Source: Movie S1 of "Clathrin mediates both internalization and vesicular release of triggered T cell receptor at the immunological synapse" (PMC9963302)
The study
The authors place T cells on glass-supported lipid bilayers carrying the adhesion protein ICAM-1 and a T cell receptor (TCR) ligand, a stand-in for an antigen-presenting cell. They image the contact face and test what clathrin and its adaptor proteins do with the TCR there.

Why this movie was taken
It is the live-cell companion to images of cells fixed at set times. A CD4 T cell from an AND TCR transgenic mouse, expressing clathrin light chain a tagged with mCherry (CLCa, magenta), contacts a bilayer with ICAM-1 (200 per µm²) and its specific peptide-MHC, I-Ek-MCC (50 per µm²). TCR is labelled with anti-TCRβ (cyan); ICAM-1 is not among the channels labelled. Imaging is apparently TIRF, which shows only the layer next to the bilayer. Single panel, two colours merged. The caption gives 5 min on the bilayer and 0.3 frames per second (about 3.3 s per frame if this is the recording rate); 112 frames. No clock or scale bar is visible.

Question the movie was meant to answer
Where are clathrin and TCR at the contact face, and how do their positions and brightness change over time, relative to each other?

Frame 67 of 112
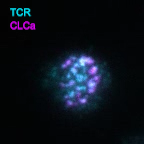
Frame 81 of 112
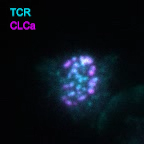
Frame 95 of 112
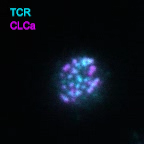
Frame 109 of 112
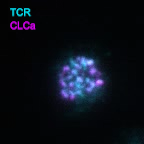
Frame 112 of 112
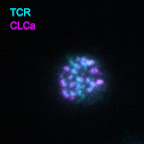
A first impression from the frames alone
A clathrin burst seems to pass from one TCR cluster to its neighbour. Frames: at frame 89 a compact clathrin-rich spot sits on the inner side of the outlying patch. By frame 92 that spot has gone and a similar one lies at the near end of the next patch up. This patch carries more clathrin by frames 99 to 102. The notes treat these as separate events. Inference: one mobile clathrin structure, such as an endosome or a detached coated patch, may have moved between clusters within about 10 s at 3.3 s per frame. If so, some gains and losses of clathrin are exchange between clusters rather than coat assembly and disassembly. Two unrelated bursts remain possible.

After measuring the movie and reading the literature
Neighbouring clathrin flashes, handover neither shown nor excluded
In one T cell, one clathrin spot flashed and faded where it was and a spot about ten pixels away then flashed where it was; nothing was seen travelling between them, but the movie is too slow to rule out a quick jump.

The decisive tests, faster frames and markers for coats and endosomes, cannot be run on this movie. What follows is one pair of flashes in one cell, with no second movie.

The flashes are real. A clathrin spot on the inner side of the outlying patch builds from frame 86, peaks at frame 89 and is near its starting level by frame 91-92. A second, about ten pixels up at the near end of the next patch, appears within one frame at frame 91 and falls at frame 94. The second's onset is about seven times, and the first's initial drop about 3.6 times, the step noise of control patches. TCR stays level and drift is negligible.

A handover is neither shown nor excluded. Against it, the first spot loses about half its excess in frame 90 without moving, while neither the midpoint nor the second site gains. A planted spot caught midway was easily found, though a jump between exposures would not be. The second site had been as bright at frame 81. For it, the second spot comes on abruptly just as the first reaches or nears baseline, and a small flicker returns at the first site one frame after the second fades. The first reader's refuting pattern is therefore only partly met: the first fades in place, but the second does not visibly brighten while it fades, and they are not clearly bright together. The gain at frames 99-102 is a later, gradual event a few pixels away.

Across the movie, 12 'one ends, neighbour starts' pairs among 39 events compare with 9.2 expected by chance (p=0.19). This test is weak: three planted handovers were not reliably detected.

I lean, at about 60%, to separate short clathrin episodes. Published plaques fluctuate and uncoat in 6-10 s, similar to the first spot's fading; carrying that over to T cells is inference. Whether each episode is coat turnover or a visiting vesicle is untested.

The wider idea of moving clathrin rests on one candidate path at frames 30-33 and one clathrin-only spot outside TCR clusters at frames 6-9. In other cells, most such motile clathrin is endosomal.

The source paper gives only stills a minute apart and averaged traces for its live cells, and the supplementary figures viewed are of fixed cells. My searches found no report of clathrin exchange between TCR clusters. Imaging at 5-10 frames per second with EPN1 and an endosome marker would decide; AP2 alone would not, since it does not colocalize with TCR microclusters.

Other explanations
1. One structure hopped between frames 90 and 91, or left and re-entered the TIRF layer: about 32%. For: order, 10 px distance, abrupt B onset, comparable residual flux (911 against 743), no TCR change, A's flicker at frame 95 after B fades, and TCR-poor clathrin features elsewhere that appear to move (frames 30-33). Against: A dims by about half in place in frame 90 without gain elsewhere, so intensity is not conserved in that frame; no intermediate; B's site was bright before. 
2. Optical merging of sub-clusters without net gain: about 5%. Summed clathrin over each patch also rises (outer 80 to 100, frames 85-88; upper 81 to 97, frames 89-92). 
3. Noise, drift, focus, splice: under 3%. B's step is about 7 SD, drift is 0.1 px or less, TCR is steady. 
4. That the rise at frames 99-102 is the arriving structure: not supported; B had faded by frame 94 and the later rise is gradual and 3-4 px away.

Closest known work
Nearest opened: PMC2731173 (passages), live clathrin pits and plaques in adherent non-T cells. Same: plaque intensity fluctuates, uncoating takes 6-10 s, hot spots show repeated uncoating, and most more motile clathrin objects are endosomes. Differs: no TCR or T cell; AP-2 used to separate classes. Left as new: only an example, in one T cell, of short clathrin changes at TCR clusters with steady TCR. 
PMC9963302 (source, opened): same movie, mean recruitment only. 
PMC5913236 (passages opened): mobile flotillin/TCR network in Jurkat cells, TCR uptake clathrin-independent; vesicles not clathrin-bearing. 
PMC2691479 (passages opened): SNX4-clathrin-dynein; general precedent for clathrin on endosomes. 
PMC7265453 (abstract only): clathrin-mediated TCR entry into IRAP endosomes.

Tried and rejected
Kymograph A-B: two in-place bands, no sloping line. Handover statistics: late movie 5 pairs against 6.3 expected (p=0.82) at low threshold, 1 against 0.33 (p=0.33) at middle, uninformative with 2 events at the top; whole movie no excess; planted handovers show the test is weak. That these two are the only events above the top late-movie threshold and are neighbours favours a link, but they were chosen for looking so, and I have no unbiased test of it. Lagged correlation A-B +0.34 at lag 2: in the direction of a handover, but dominated by this pair. Flux similarity: baseline-dependent, not decisive. Gaussian fit giving B 49+/-11 in frame 90: withdrawn; five-baseline check finds B at 0 to +10, within noise, so the 'both present at once' argument against a hop is dropped.

